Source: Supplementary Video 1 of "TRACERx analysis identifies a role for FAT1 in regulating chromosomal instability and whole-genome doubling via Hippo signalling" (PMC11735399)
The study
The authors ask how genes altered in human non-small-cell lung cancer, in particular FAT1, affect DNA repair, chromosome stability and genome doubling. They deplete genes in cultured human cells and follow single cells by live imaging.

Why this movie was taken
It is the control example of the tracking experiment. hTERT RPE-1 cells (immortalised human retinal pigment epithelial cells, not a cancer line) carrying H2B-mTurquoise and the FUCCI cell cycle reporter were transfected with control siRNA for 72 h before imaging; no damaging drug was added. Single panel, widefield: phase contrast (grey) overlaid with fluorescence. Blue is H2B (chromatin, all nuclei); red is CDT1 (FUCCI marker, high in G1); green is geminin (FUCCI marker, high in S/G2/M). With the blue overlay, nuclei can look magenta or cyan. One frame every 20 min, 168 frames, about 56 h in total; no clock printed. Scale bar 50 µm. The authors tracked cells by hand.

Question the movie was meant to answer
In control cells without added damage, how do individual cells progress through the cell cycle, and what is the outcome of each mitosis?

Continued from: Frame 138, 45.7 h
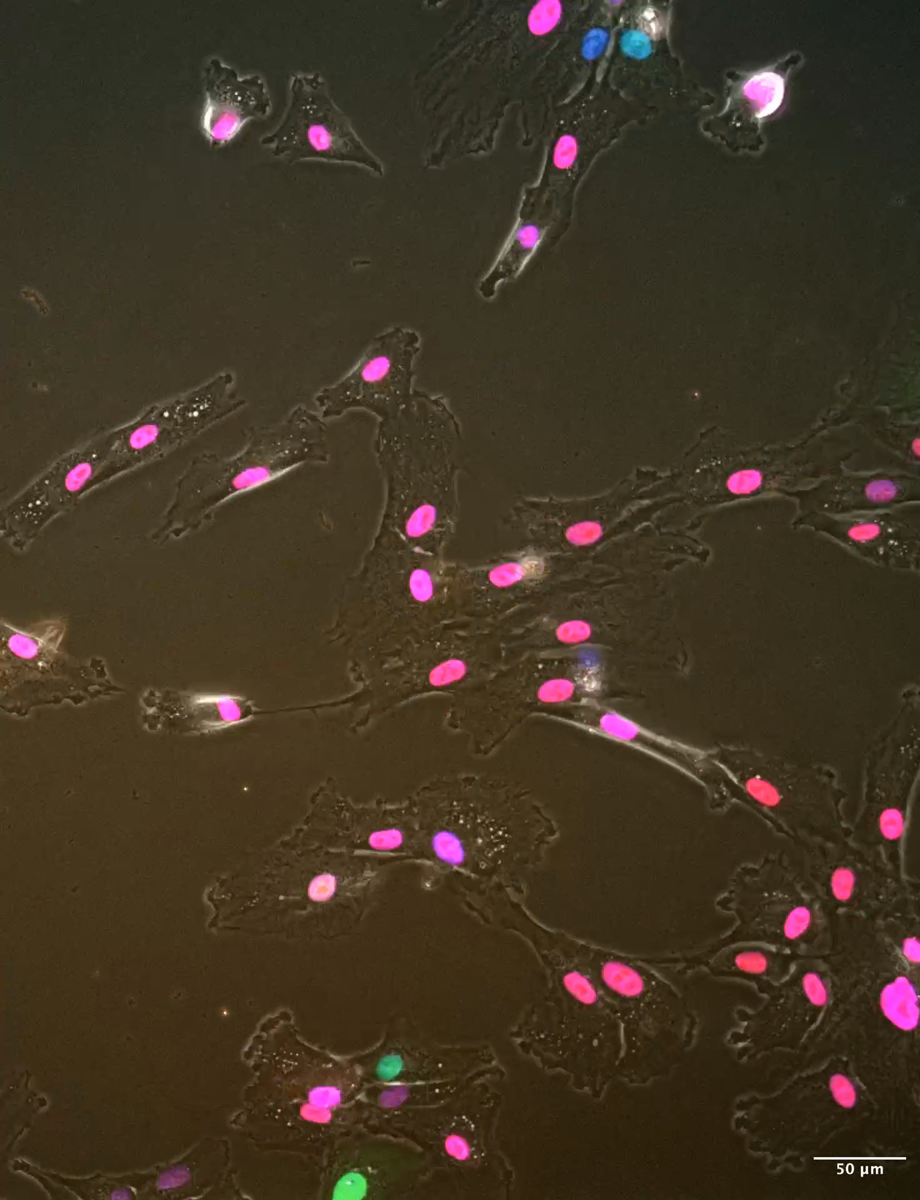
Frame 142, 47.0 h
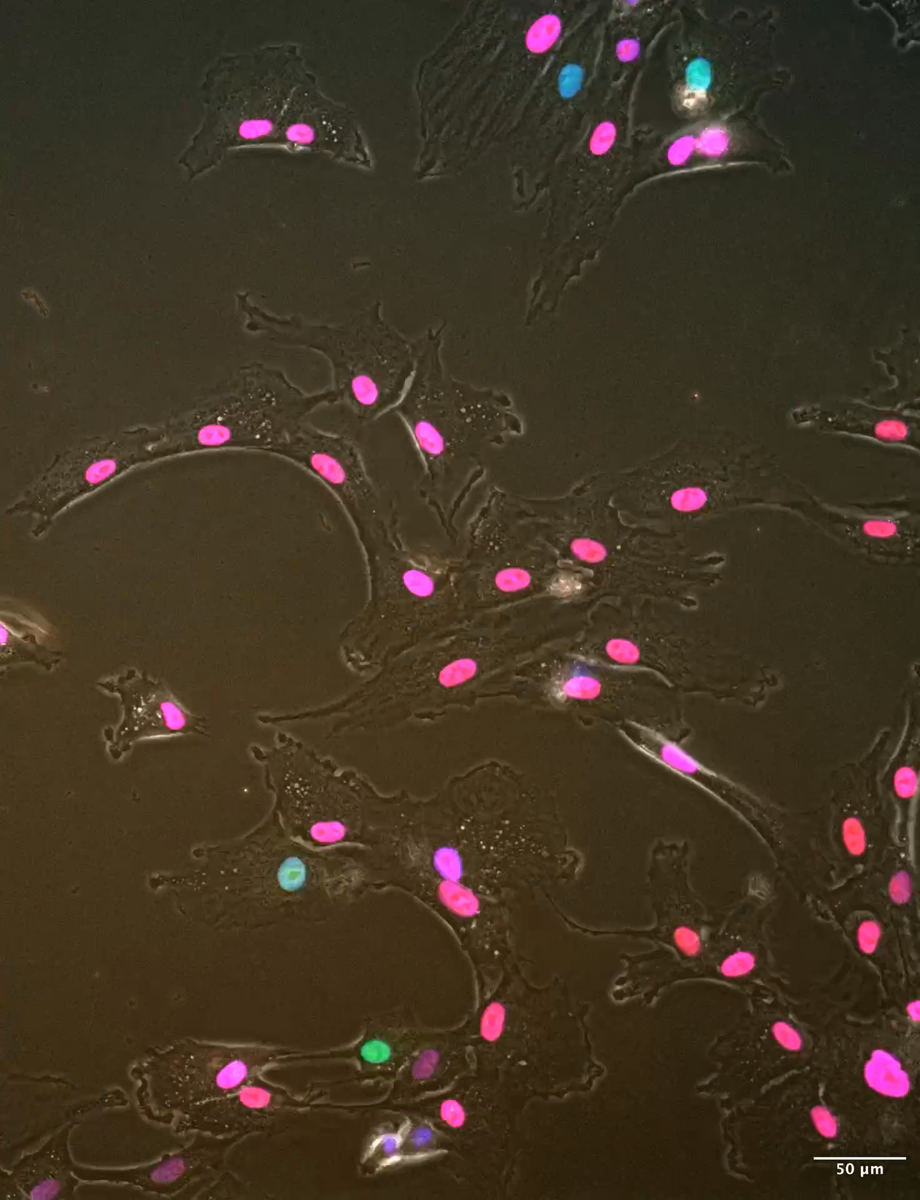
The control cells complete one more mitosis while S-phase entry picks up again. The brighter S/G2 cell at the lower edge still holds geminin in its nucleus at 46.0 h. By 46.3 h geminin has spread through the contracting cell, and by 46.7 h the cell is round. At 47.0 h two H2B masses lie in small, still contracted bodies with almost no geminin. That puts probable nuclear envelope breakdown to chromatin separation within about an hour, so any checkpoint delay was short.

In the middle cluster, one cell passes from G1 into S with a long overlap. Its geminin had already risen beside strong CDT1 by 45.7 h; CDT1 then falls to about a quarter by 47.0 h while geminin keeps building. This order suggests APC/C-Cdh1 was off before replication-linked CDT1 destruction began. The upper-edge nucleus that lost CDT1 earlier now gains geminin, confirming its commitment; its CDT1-positive relative crawls up beside it, still uncommitted.

A rounded G1 cell at the upper left respreads against a neighbour, so the two adjacent nuclei there belong to two cells. The cell-in-cell candidate also flattens, both its nuclei CDT1-positive. The large lobed nucleus moves as one unit, favouring polyploidy over overlap.

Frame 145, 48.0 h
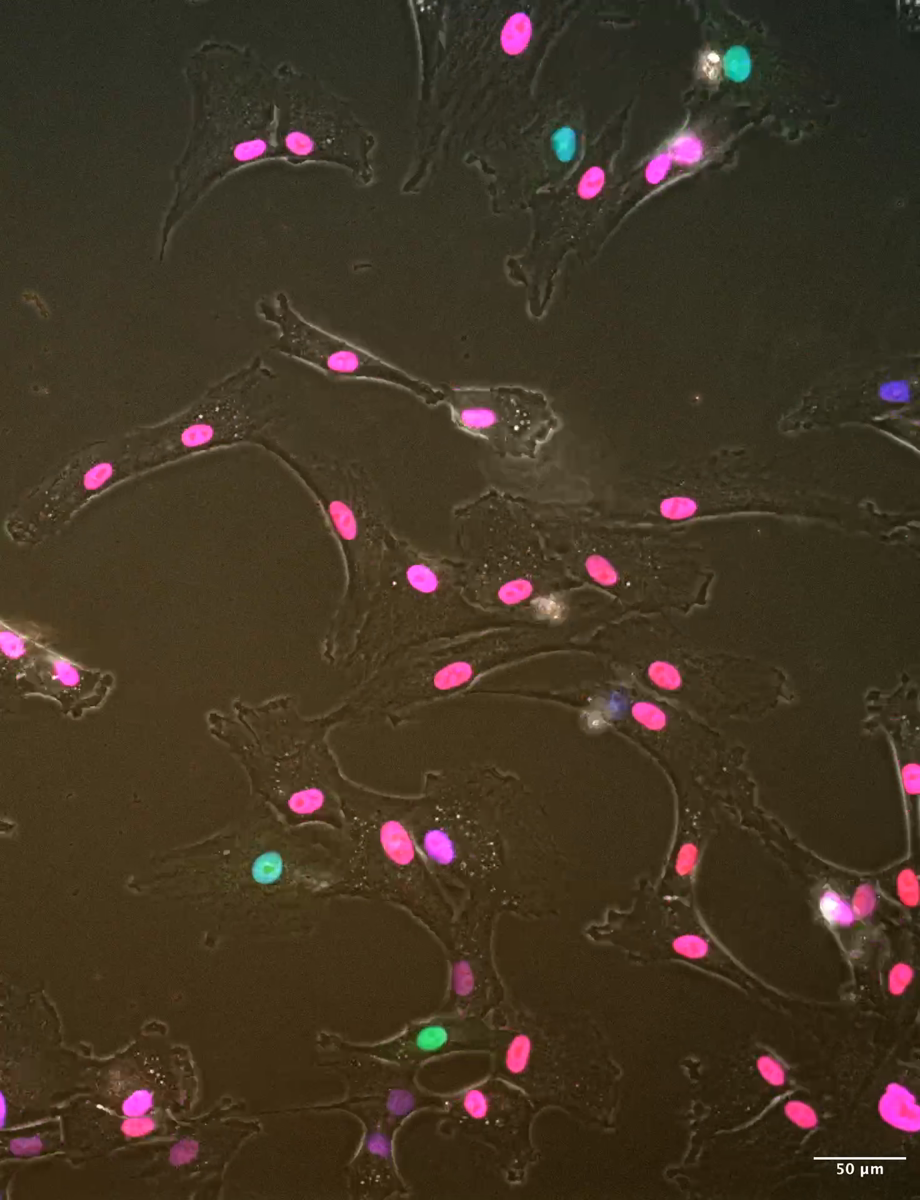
The last division now gives two separate living daughters: the small contracted bodies at the lower edge flatten by 47.3 h and crawl apart, each with one H2B-positive nucleus. They carry only faint CDT1, as expected in early G1, when the reporter is still building up. No new mitosis is visible.

S/G2 continues alongside. The two geminin-positive nuclei at the upper edge brighten modestly, supporting ongoing synthesis while APC/C-Cdh1 stays off. The lower-cluster cell that recently lost CDT1 remains geminin-positive and interphase, while most neighbours hold in G1.

An elongated G1 cell stays stretched through 47.7 h, then has moved tens of micrometres and contracted against a weakly CDT1-positive neighbour by 48.0 h. With no geminin, this looks like rear detachment and actomyosin recoil, not mitosis. Two other G1 cells leave the central group, respread and remain linked.

Between the two upper-left nuclei a phase-bright line marks the border of the cells that came together here.

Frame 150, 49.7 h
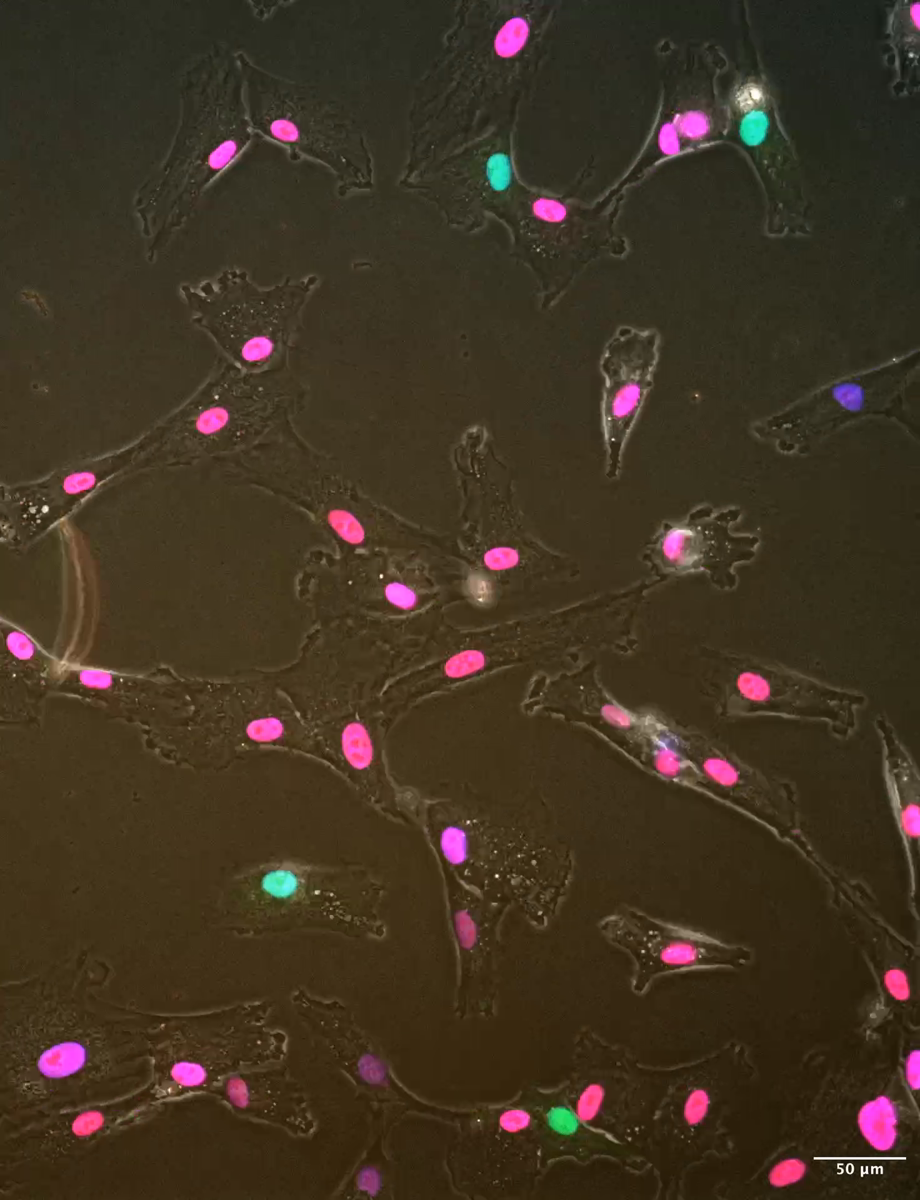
The control cells spend this interval entirely in interphase: four geminin-positive nuclei stay intact in spread cells, and no mitosis or clear new S-phase entry appears. One of the two upper-edge S/G2 nuclei gains geminin further, as expected while APC/C-Cdh1 stays off. The two daughters of the 47.0 h division move farther apart and still show only faint CDT1 nearly three hours later, so early G1 reporter recovery remains slow.

The two touching upper-left G1 cells begin to part, with their shared border plain between two cell bodies, so adhesion here was temporary.

G1 cells mostly change partners. The contracted cell breaks free, rounds by 48.7 h and re-elongates alone, while its neighbour joins another group. Another detaches by 49.3 h and stays undivided. A third moves rapidly to cells gathered around a corpse-like body. All keep CDT1, which fits adhesion release and actomyosin contraction rather than cell cycle progression.

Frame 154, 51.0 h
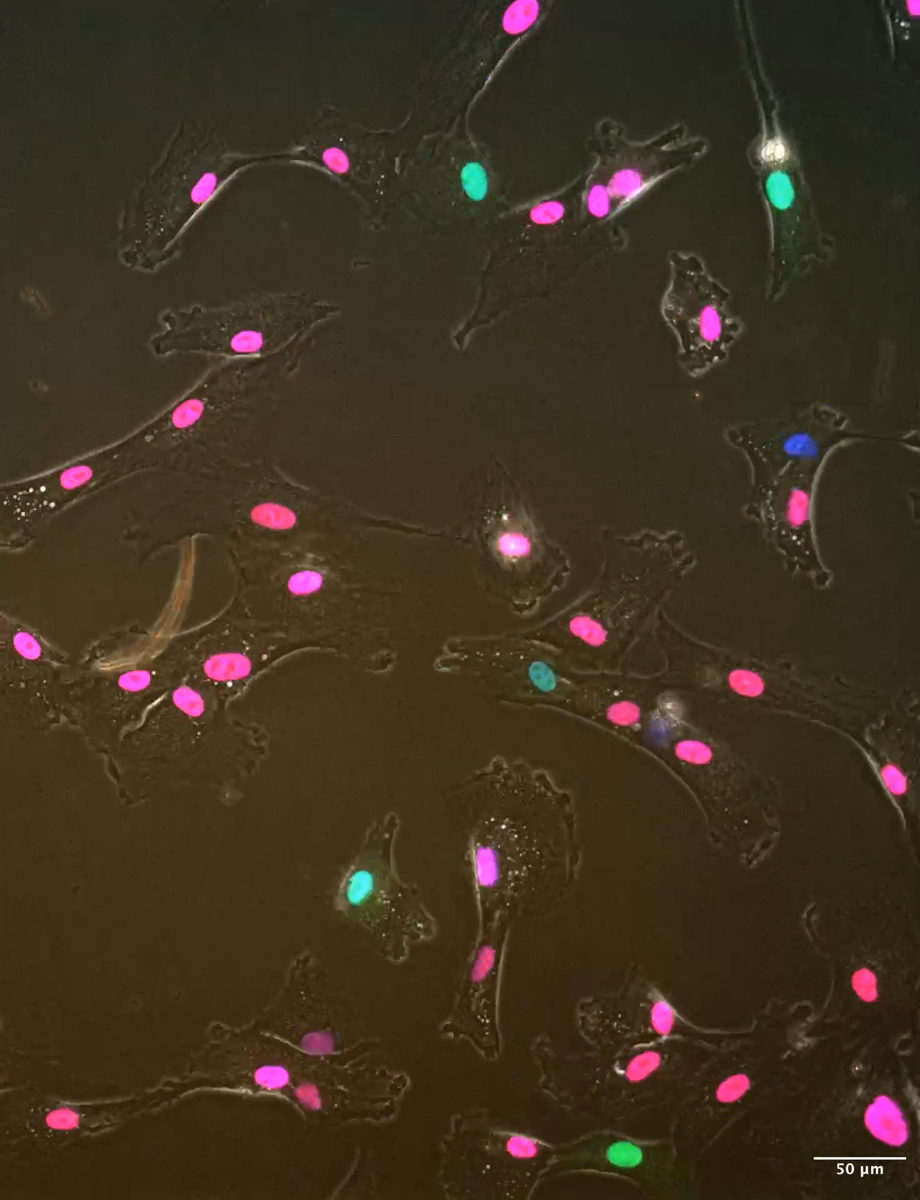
Two more control cells leave G1. In the chain around the corpse-like body, one nucleus with already fading CDT1 at 49.7 h has lost the reporter by 50.0 h, then turns geminin-positive and strengthens to 51.0 h. Its neighbours keep strong CDT1, so the cell commits alone. The brief gap between rapid CDT1 loss and slower geminin build-up fits S-phase proteolysis followed by synthesis. Near the right edge, a weakly CDT1-positive cell shows only H2B by 51.0 h, just as a G1 cell joins it. It has probably entered S too, but geminin must still confirm this.

The four established S/G2 cells remain in interphase. One contracts and turns with geminin still confined to its nucleus, so its envelope is intact and this is migration rather than mitotic rounding.

One daughter of the 47.0 h division joins the lower-left G1 cells with CDT1 still weak after four hours; its sister leaves the field, so its next fate will not be seen.

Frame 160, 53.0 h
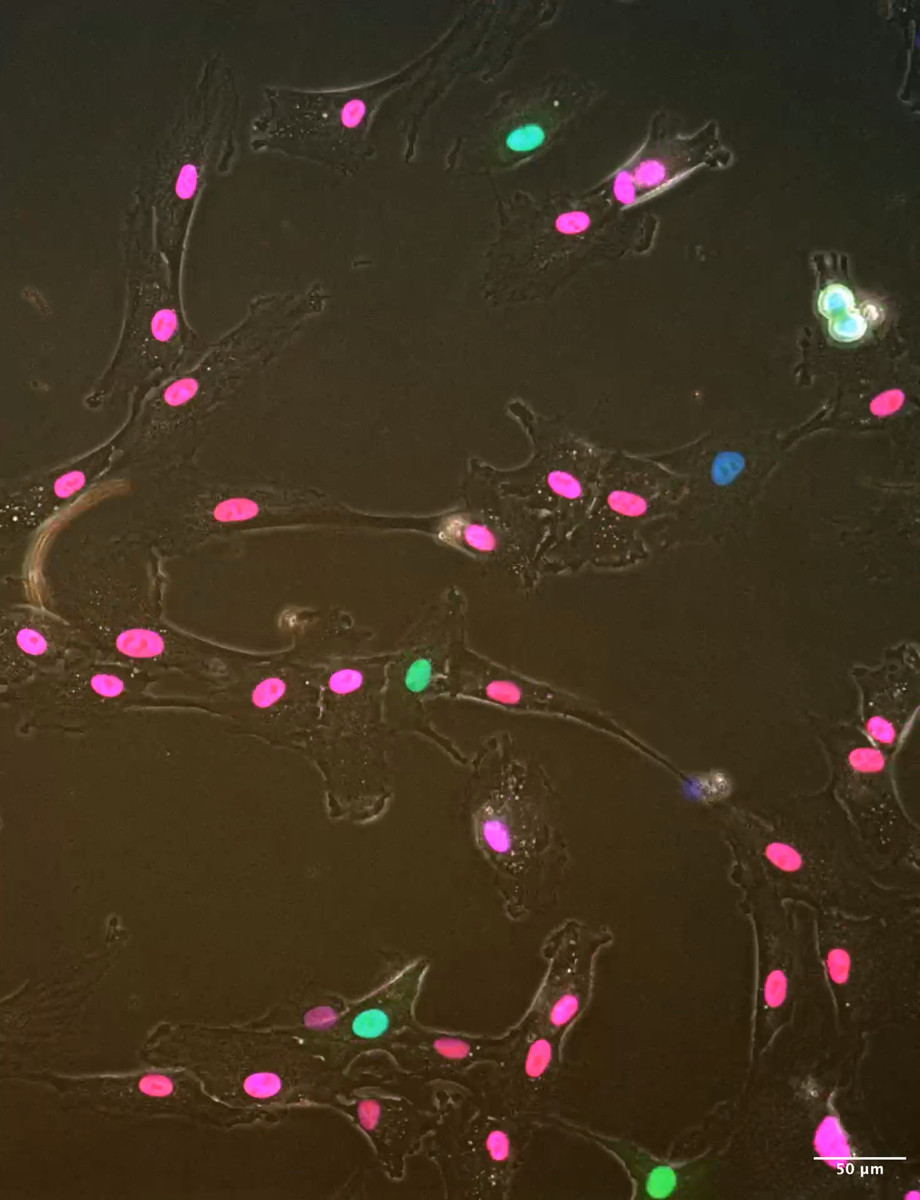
The control cells add another mitosis, this time in the upper-edge S/G2 cell that carries a corpse. It contracts with geminin still nuclear at 52.0 h and remains attached at 52.3 h. By 52.7 h it has rounded with geminin throughout, and by 53.0 h two touching round bodies each hold an H2B mass. Passage from an interphase nucleus to cleavage within about 40 minutes argues against a long checkpoint delay, and the corpse clinging outside did not block division. Some geminin still seems to remain, so APC/C-driven clearance is probably unfinished; separation and survival of the daughters are still open. The other upper-edge S/G2 cell stays flat.

Near the right edge, the cell that had lost CDT1 now gains weak geminin, supporting S-phase entry. The chain cell's geminin also strengthens. The small lower S/G2 cell contracts, then respreads undivided among G1 neighbours, so that was migration. The 47.0 h daughter there still shows only weak CDT1 after six hours.

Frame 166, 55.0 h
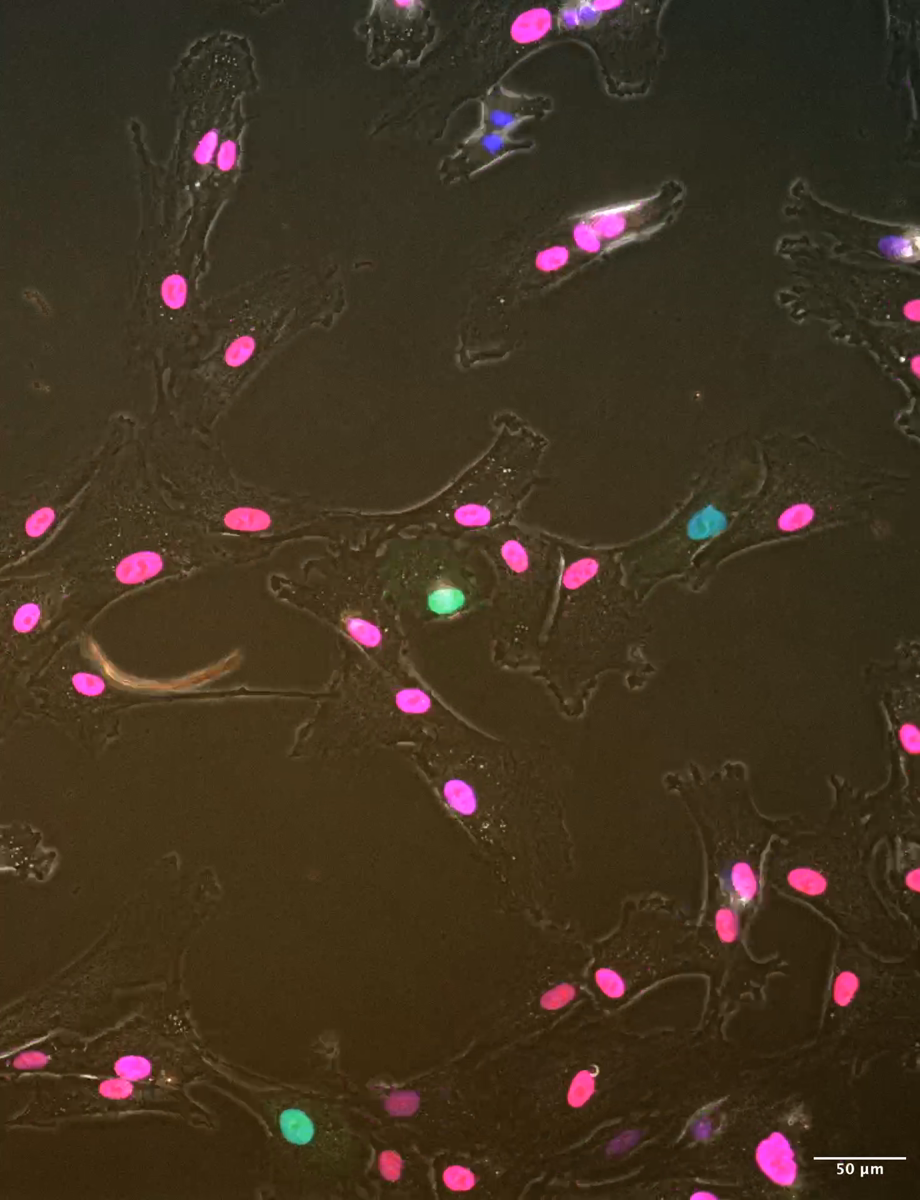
Three mitoses reach two daughters each in this interval. The corpse-bearing division clears its leftover geminin by 53.3 h, as expected once APC/C acts at anaphase. Its daughters crawl toward the field edge, where only one is clearly followed to 55.0 h. A geminin-positive cell at the lower edge rounds by 53.3 h and has divided by 53.7 h; its daughters have spread by 55.0 h with faint CDT1. The remaining upper-edge S/G2 cell keeps geminin nuclear until 54.0 h. Geminin fills it at 54.3 h, probably after envelope breakdown, and by 55.0 h two geminin-free daughters are already spreading. None of the three shows a long checkpoint delay.

Geminin rises in the cell near the right edge, confirming S-phase entry. The chain S-phase cell moves onto a corpse but stays in interphase, as does the lower-cluster S/G2 cell.

At the upper left, two G1 cells crawl together until their nuclei touch, showing how migration can mimic binucleation. The 47.0 h daughter still has only weak CDT1 after eight hours.

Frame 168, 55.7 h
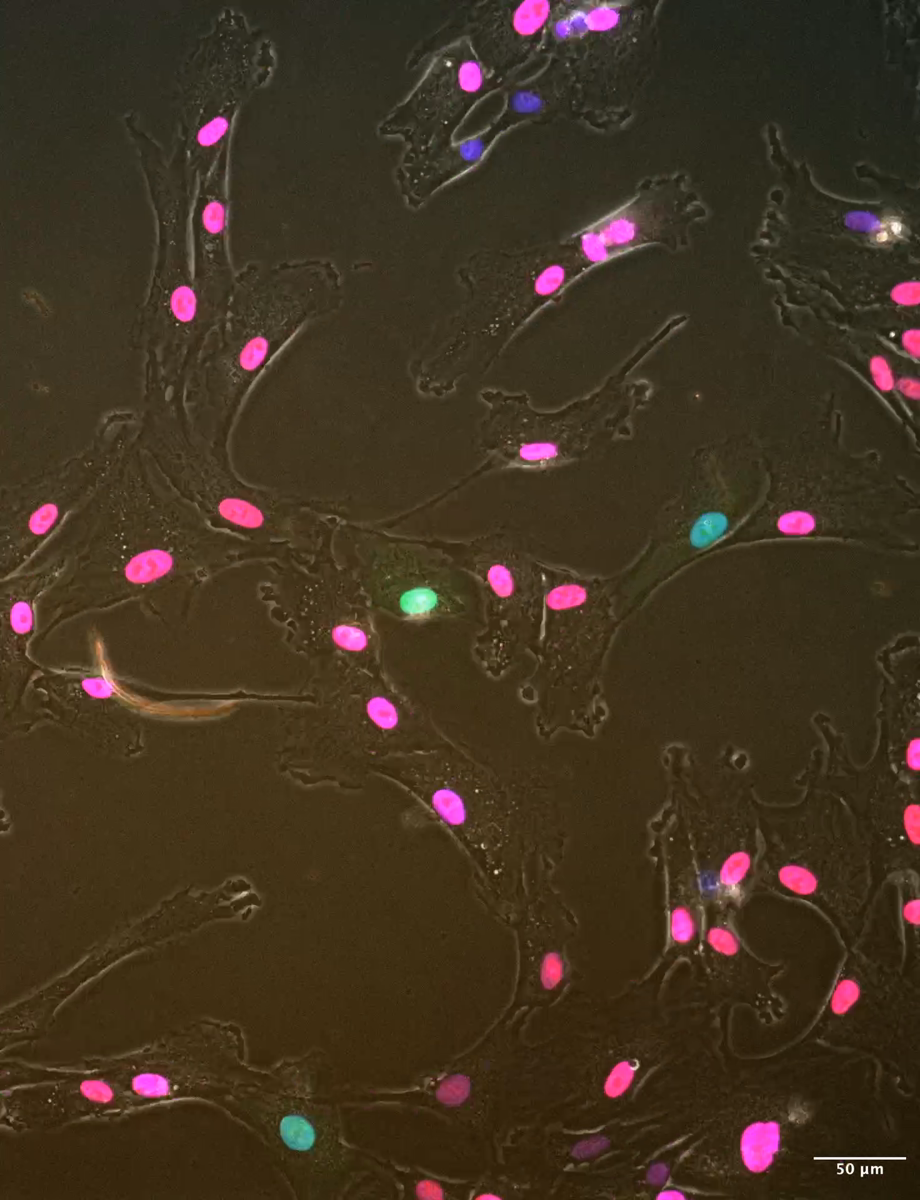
The control cells stay in interphase here, with migration the main activity. The two newest daughters near the upper edge crawl apart into spread bodies, each with one H2B-positive nucleus and hardly any CDT1, as expected about an hour after geminin loss; a G1 cell joins them. The daughters of the 53.7 h division also survive with faint CDT1.

The three S/G2 cells keep nuclear geminin. Two hold or gain it, but the flat lower-cluster cell falls by about a fifth between 55.0 and 55.7 h while its nucleus stays intact. That could be the start of another withdrawal from G2, though the movie ends before the outcome.

The touching upper-left nuclei separate again, confirming two cells. A G1 cell pulls out of the central chain with a long trailing tail, consistent with slow rear detachment. The large lobed nucleus remains one CDT1-positive unit, still favouring polyploidy.

Across the movie, about twenty-one followed mitoses were brief and gave two daughters, against five cells that lost geminin undivided (three by 5.3 h, one at 25.3 h, one at 30.3 h). Skipping or failing mitosis is therefore a minority outcome, but not a rare accident, among these control cells.

